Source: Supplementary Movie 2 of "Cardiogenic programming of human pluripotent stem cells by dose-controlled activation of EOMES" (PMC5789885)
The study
The authors use human pluripotent stem cells to test what the transcription factor EOMES does in heart-cell differentiation. They remove the gene, or switch on an EOMES transgene with doxycycline (TET-ON), and examine the resulting cells.

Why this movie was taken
It documents a live culture from the TET-ON protocol, started directly in a routine 6-well maintenance culture. The cells are human embryonic stem cells (HuES6 background) with their own EOMES genes intact plus the inducible transgene, at day 11. In the general protocol for this line, doxycycline (0.25 µg/ml) is given for the first 3 days and the WNT inhibitor C-59 is added from day 2; the exact settings for this well are not stated. The view looks like transmitted light, with no fluorescent marker visible. There is one panel; the first frame is a wide view with curved edges and the last looks more magnified. No scale bar, clock or frame interval is given, and playback speed relative to real time is unknown.

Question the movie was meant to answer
What do the cells look like at day 11, is there any movement, and if so, where and how uniform is it across the culture?

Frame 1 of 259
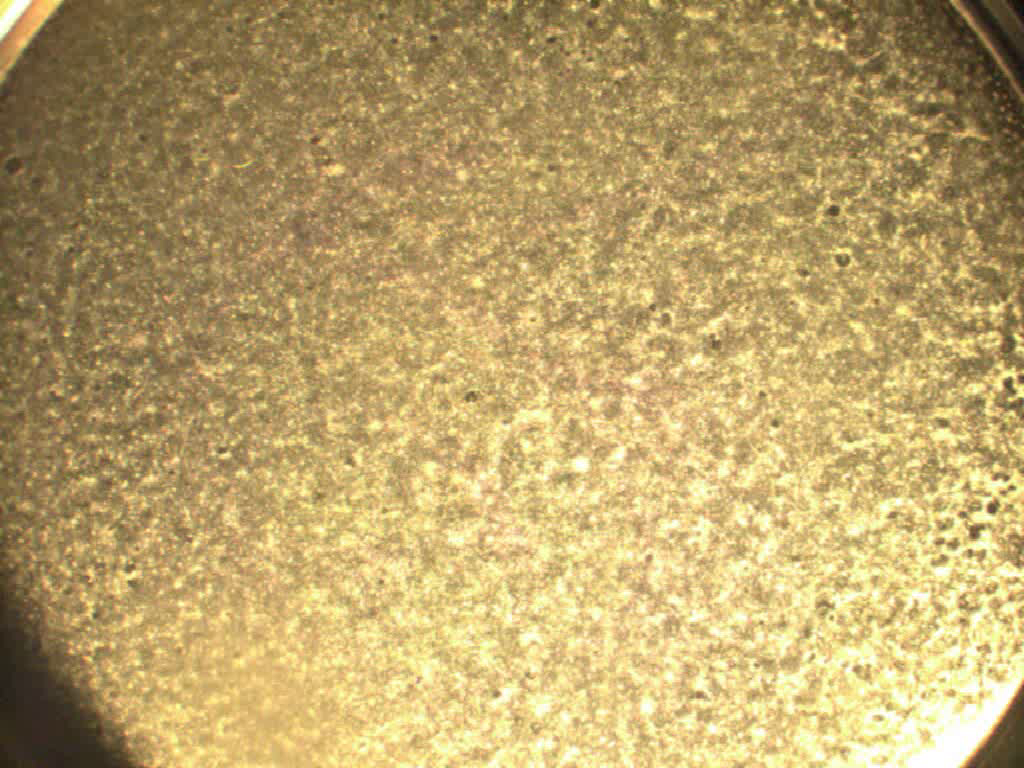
This well holds human embryonic stem cells that carry a doxycycline-switched EOMES transgene, now eleven days into differentiation. In embryos and in standard cardiac protocols, WNT and Nodal/Activin signals switch on EOMES in primitive-streak-like cells, where it helps activate mesoderm genes such as MESP1; WNT must then fall for these cells to become cardiac. Here a doxycycline pulse supplies EOMES directly and C-59, by blocking WNT secretion, probably provides the later drop. If the cells have become cardiomyocytes, calcium released at each action potential should shorten their sarcomeres, and gap junctions should let neighbours contract together. The movie asks whether that happens, and whether it involves the whole culture or scattered patches.

At day 11 the cells form an almost continuous, dense layer across the visible well, with fine, refractile granular texture and no obvious separate colonies or large bare areas. The layer is coarser toward one side of the well, where dark rounded spots cluster; these may be thicker cell clumps, small gaps or dead cells. Such broad coverage suggests the cells survived and grew throughout, but texture alone cannot identify cardiomyocytes, and a single frame cannot show beating.

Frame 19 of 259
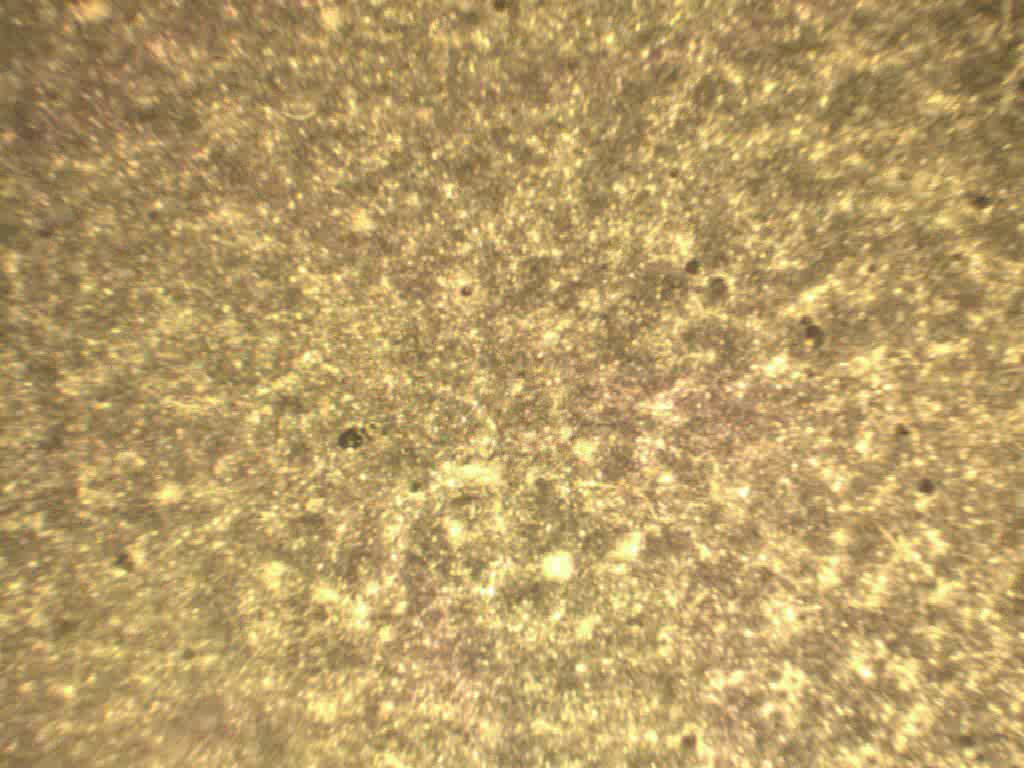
The cells hold together as one continuous sheet at closer range, but no contraction can be identified yet. The layer looks essentially the same over the first few frames, and then the magnification rises, so every landmark spreads outward together. A beat would instead pull neighbouring cells together and let them spring back, and small movements of that kind would be hidden during the zoom. This stretch is therefore not evidence that the cells are quiet.

The closer view shows brighter, coarser patches woven into finer-textured areas without clear bare gaps between them. The patches are probably places where cells have piled up or thickened, so the sheet is uneven in depth even though its coverage is broad. Near the middle of the well, the few dark bodies are compact, and one looks like a lump with small fragments beside it. That fits dead-cell clumps or debris better than holes in the sheet.

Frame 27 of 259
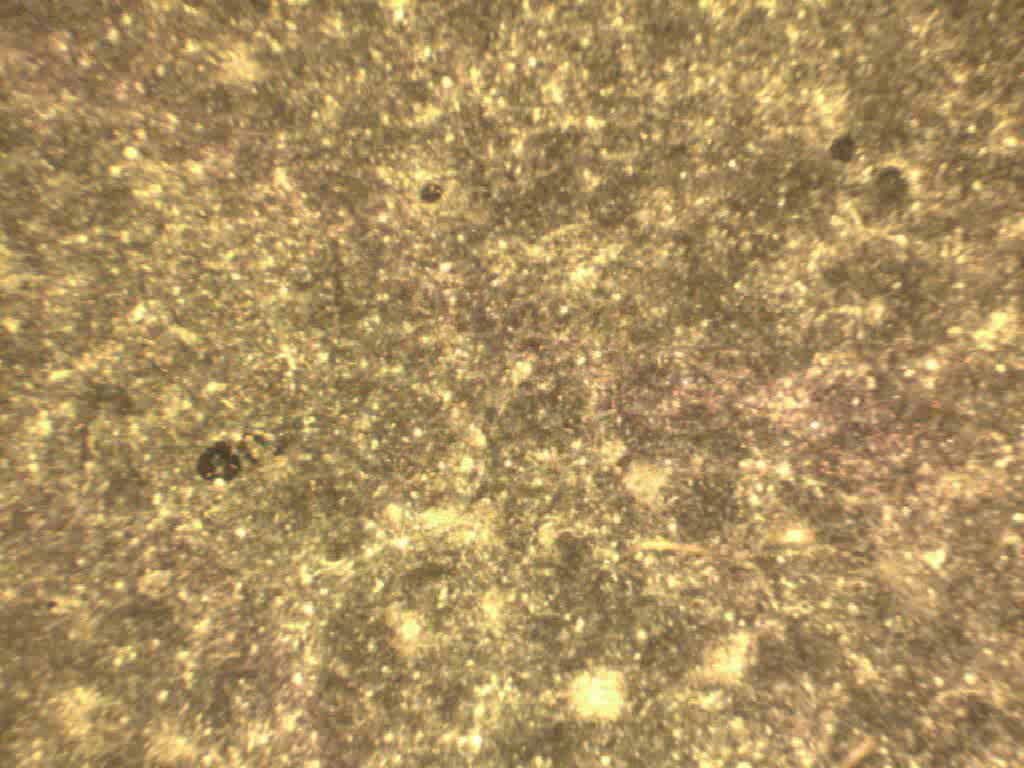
The sheet shows no contraction that can be separated from the continuing zoom. Landmarks in different parts of the layer move apart by about the same factor, a little under twofold, with no pull-and-release in any one patch. A beat would shorten one group of cells and stretch its neighbours; a small one could still be lost in this enlargement, so beating remains untested.

The closer view does show how the cells are arranged. They still form an unbroken layer, with bright, soft-edged patches among darker, finely granular areas. The patches probably mark thicker or piled-up cells lying partly out of focus, which would fit dense growth over eleven days, though they do not reveal cell type. The largest dark body now resolves into an irregular lump with smaller pieces trailing from one side, which strengthens the reading of dead-cell clumps or debris. If it is attached, such a body could later serve as a marker of the sheet's movement.

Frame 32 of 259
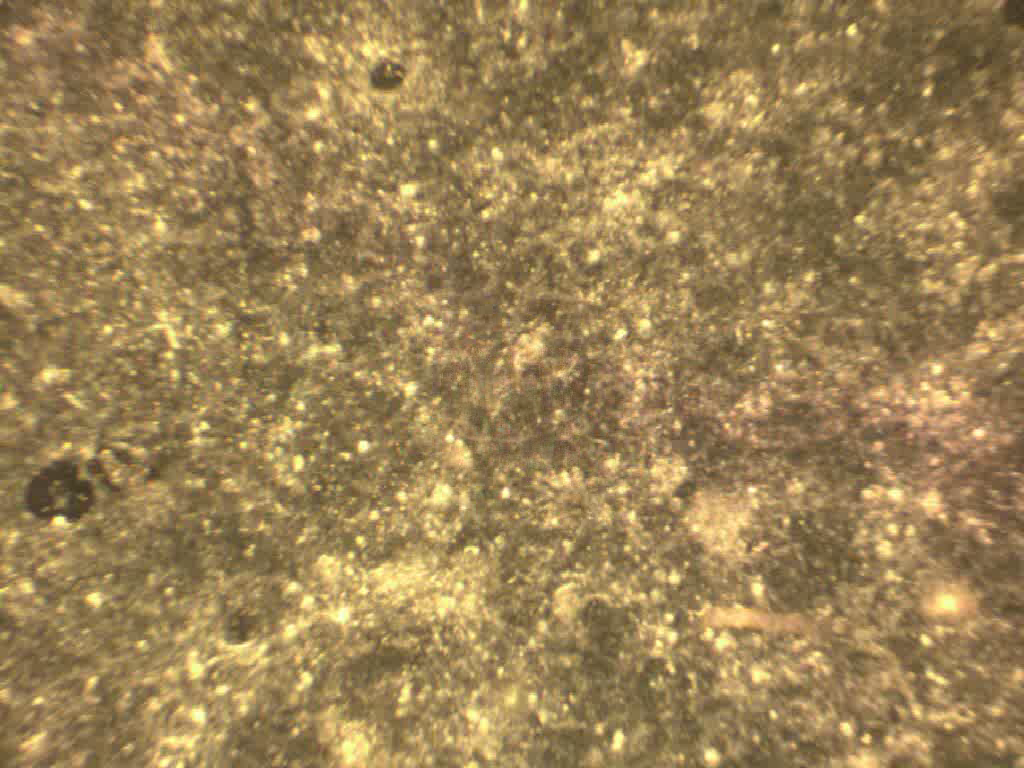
The sheet shows no contraction over these few frames; it only becomes further enlarged. Landmarks in widely separated parts of the layer spread apart by the same factor, about one and a half, without any patch shortening and springing back. Synchronous beating would have to exceed this steady enlargement to be seen, so the result says little about whether the cells are cardiomyocytes, and this is still no evidence of quiescence.

The dark lump, its trailing fragments and the smaller dark bodies keep their places relative to neighbouring cells, so they probably rest on or adhere to the layer rather than drift in the medium. The closer view separates two kinds of bright patch. One resolves into a granular mound continuous with the surrounding cells, which supports the piled-up-cell reading. A smooth glowing spot and a nearby fibre instead stay blurred, so they probably lie outside the cells' focal plane and may be debris, a caution against treating every bright patch as thickened tissue.

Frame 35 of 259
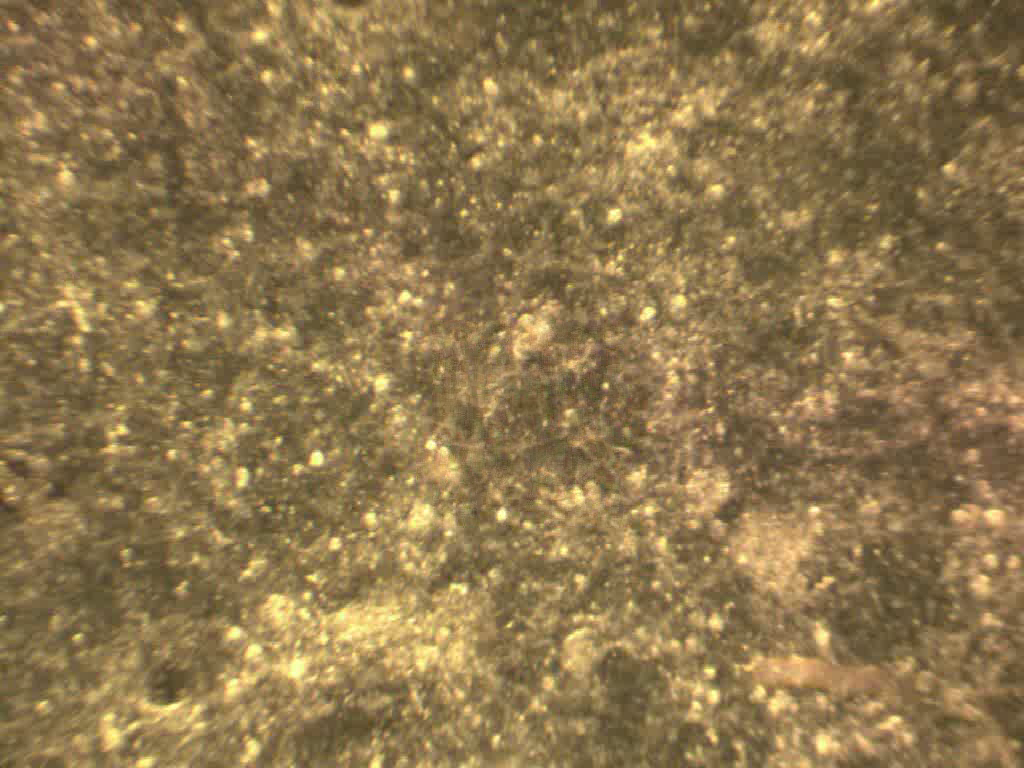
The sheet gives a first faint sign of moving by itself, probably a weak contraction, beneath the steady enlargement. The view spreads by a further quarter to a third in one direction, but once that uniform spread is allowed for, cells on one flank still shift along the layer by well under a tenth of a cell diameter per frame, and the place where they shift changes from frame to frame. Magnification would not favour one group of cells, whereas cardiomyocytes shortening in turn would. The shifts are tiny and no recoil can be followed over so few frames, so this remains a hint.

The closer view shows many small, round, refractile bodies, singly and in loose groups, scattered over a darker, finer-grained layer. They are probably rounded or dying cells on the sheet, as is common in dense differentiating cultures, though cells rounded for division or small debris could look similar. They keep their neighbours, so they are probably attached. The large dark lump has now left the view, so these bodies and the granular mound make better markers for pulls within the sheet.

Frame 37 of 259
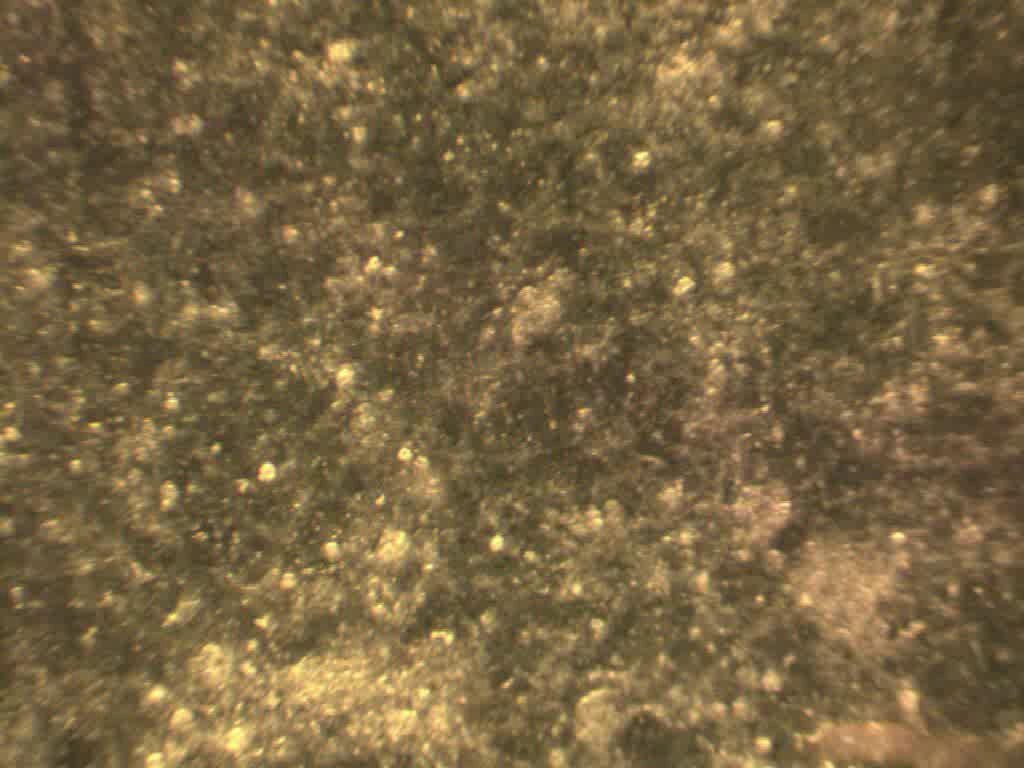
The sheet keeps moving on its own beneath the enlargement, which makes contraction more likely. All landmarks spread by about a quarter in one direction, but cells on one flank also shift together toward the middle of the view while cells beyond the middle hardly do, and the shifting zone lies slightly further along than a few frames earlier. A zoom cannot move one group against its neighbours. Coupled cardiomyocytes that shorten one after another would, because each shortening strip drags the attached layer beside it. The interval is too short to show recoil, so this is still a probable pull rather than a proven beat.

The closer view shows a pale, finely granular patch and a smaller lobe beside it, separated by a narrow dark cleft. They are probably thickened or piled-up cells with a groove between them, although the blurred edges also allow debris lying over the layer. The cleft stays open, with no clear closing or widening beyond the enlargement.

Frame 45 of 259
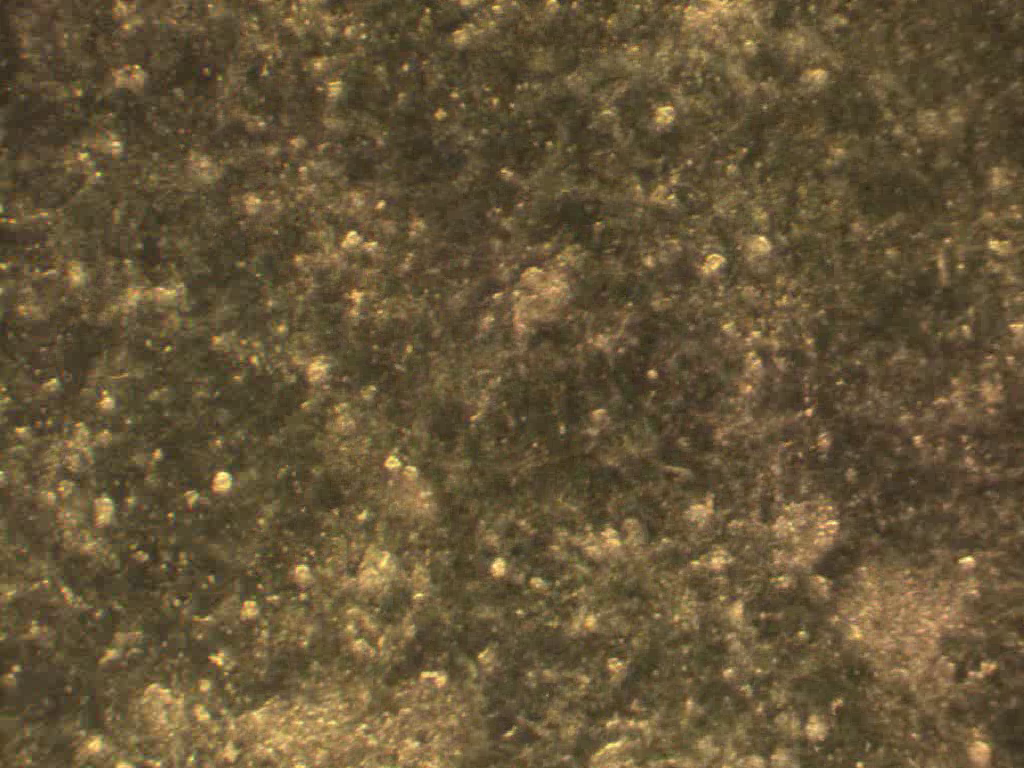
The sheet is contracting: once the enlargement slows, one strip of the layer moves against the tissue beside it. Over about five steady frames, refractile cells toward the middle of the view shift by about a third of a cell diameter in one direction, while cells near one edge shift almost as far the opposite way and cells on the far side hardly move. The layer therefore lengthens behind the moving strip and shortens ahead of it. Stage drift would carry all of them together, and magnification would not choose one strip. Coupled cardiomyocytes shortening in sequence are the likeliest cause, with the refractile cells riding passively on top. The pale lobes lie in the quieter part, and the cleft between them changes very little.

No full recoil can be followed in so short a stretch, so beat rate stays unknown. In the last frame every landmark also spreads outward by about 2%, which is a last step of enlargement on top of the tissue movement. The refractile bodies keep their neighbours, which supports their being attached to the layer.

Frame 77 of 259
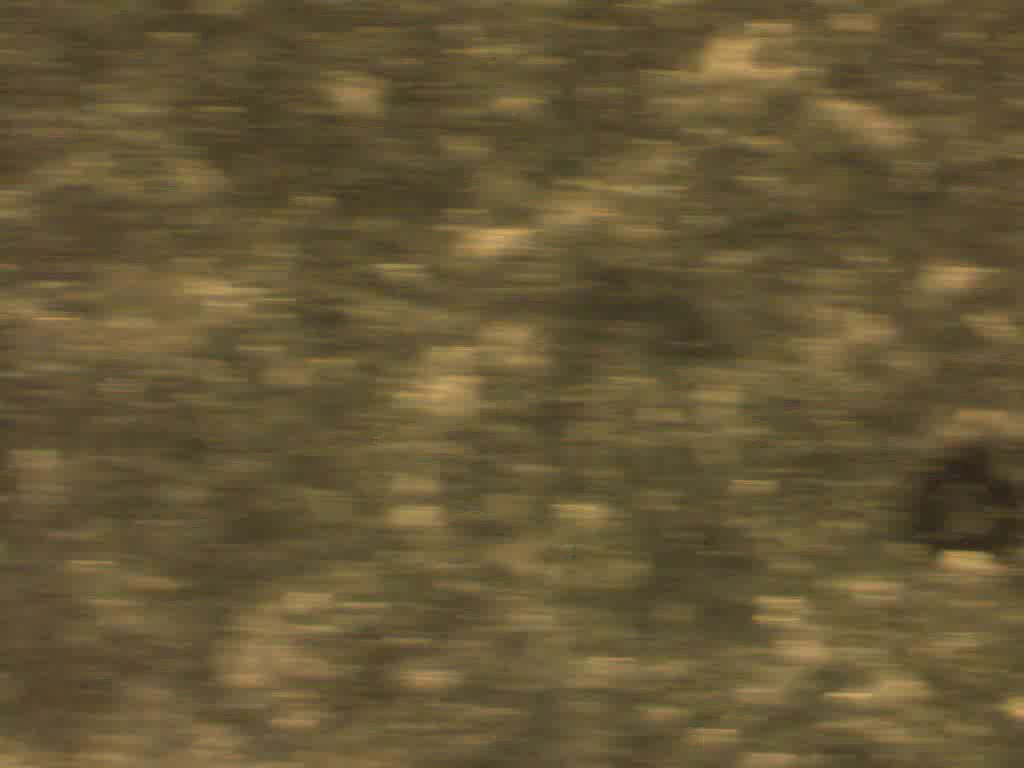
The sheet beats as a travelling wave, the behaviour expected of electrically coupled cardiomyocytes. While the view holds steady, a strip of shortened tissue spanning the view sweeps from one side to the other at roughly four refractile-cell diameters per frame. Cells ahead of it are drawn in, and they spring back once it has passed. Locally the layer shortens by about 1 to 3%, and refractile cells riding on it swing through about a quarter of their diameter, at most a little over half. A second strip follows the same path 14 to 15 frames later, so the movement is rhythmic. Stage drift cannot move neighbouring regions in opposite directions, and magnification cannot travel.

Nearly all of the view takes part, only not at the same moment, so at any instant the movement looks patchy. Gap junctions passing excitation from cell to cell would give this order. The frame interval is unknown, so the rhythm cannot be given per minute. The view is then moved across the well, streaking all cells together; the passing area is still covered, with one dark, ring-like body, probably debris or a bubble.

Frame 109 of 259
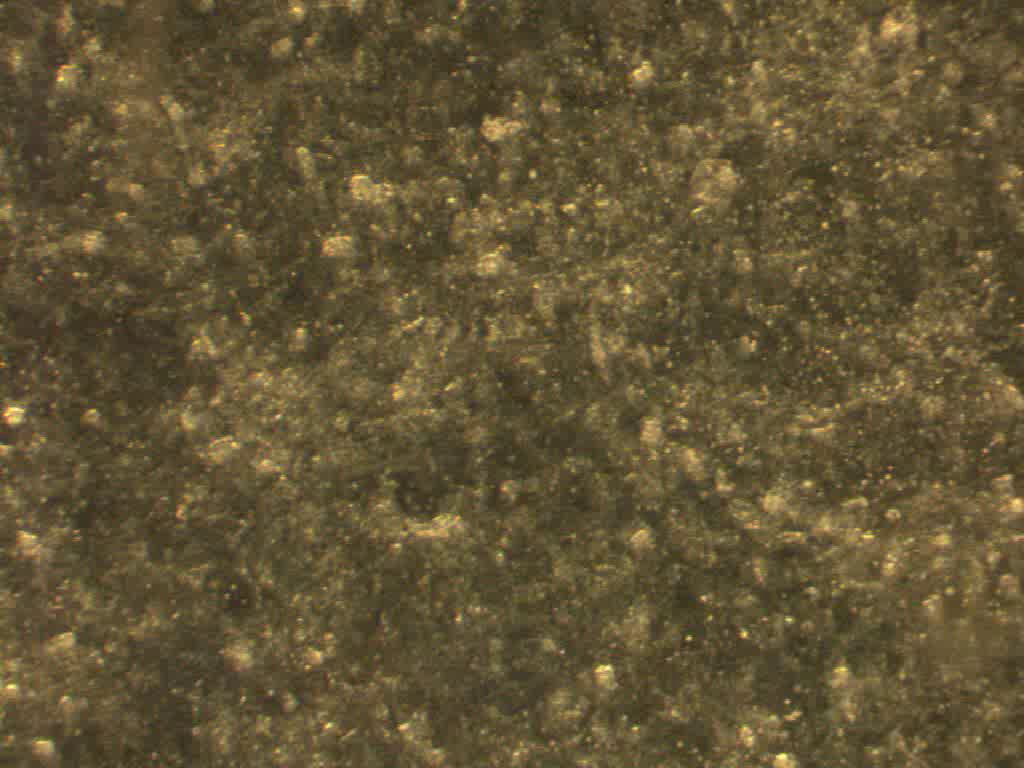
The sheet beats in this newly reached part of the well too, and here it rests between beats. Once the view settles, a fading pull in one corner relaxes, and for several frames almost every cell holds still. Then a strip of shortening appears near one edge and spreads outward as a curved front, so that by the last frame it has crossed about two thirds of the view. Cells it reaches are drawn by up to about a third of their diameter, while those beyond it have barely moved. A still layer followed by a spreading front is what coupled cardiomyocytes do when excitation arrives from a neighbouring region or starts locally; the movie does not show which.

The wider view shows a nearly unbroken layer of mixed texture, with darker, fine-grained areas between coarser, brighter stretches and refractile cells over both. The front passes through both kinds, so texture does not mark contractile from non-contractile tissue. Tissue around the dark hollow moves least; the hollow may be a small gap or a pit between raised cells, which would interrupt the pull.

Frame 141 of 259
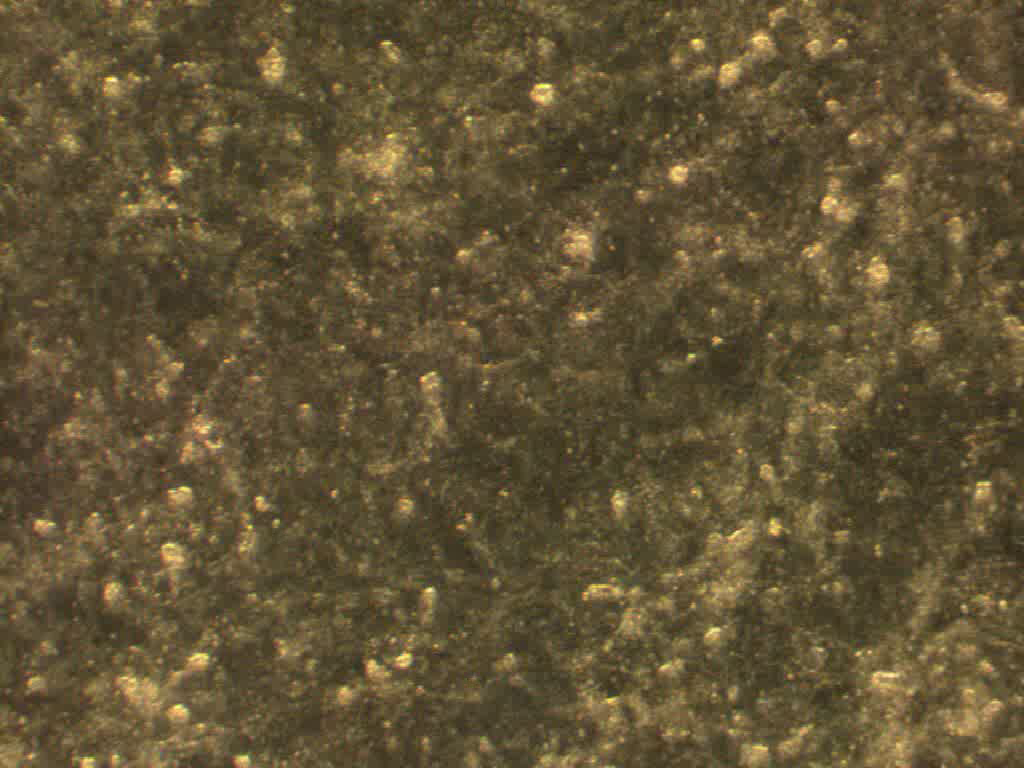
The front of contraction goes on to cross the rest of the first field, then the cells relax. Between the first few frames the shortened strip runs to the far side at about four cell diameters per frame, and refractile cells behind it return toward their resting spacing. As the view is about to leave, tissue at the edge where the front began shortens again, 19 to 20 frames after its previous turn. The beat is therefore rhythmic, and it engages nearly the whole of this field in sequence. Coupled cardiomyocytes passing excitation along the layer are the likeliest cause.

The travel to a new region smears every cell alike and hides any twitch. After arrival, cells across the whole view shift together in the same direction, which is the stage or camera settling. The new region is also densely covered, with round, refractile cells over a finer layer. An oblique band of coarser, brighter texture runs between darker areas, probably thickened or ridged tissue. In other cardiac cultures contractile cells can gather in such ridges, but too few steady frames follow the arrival to judge the band.

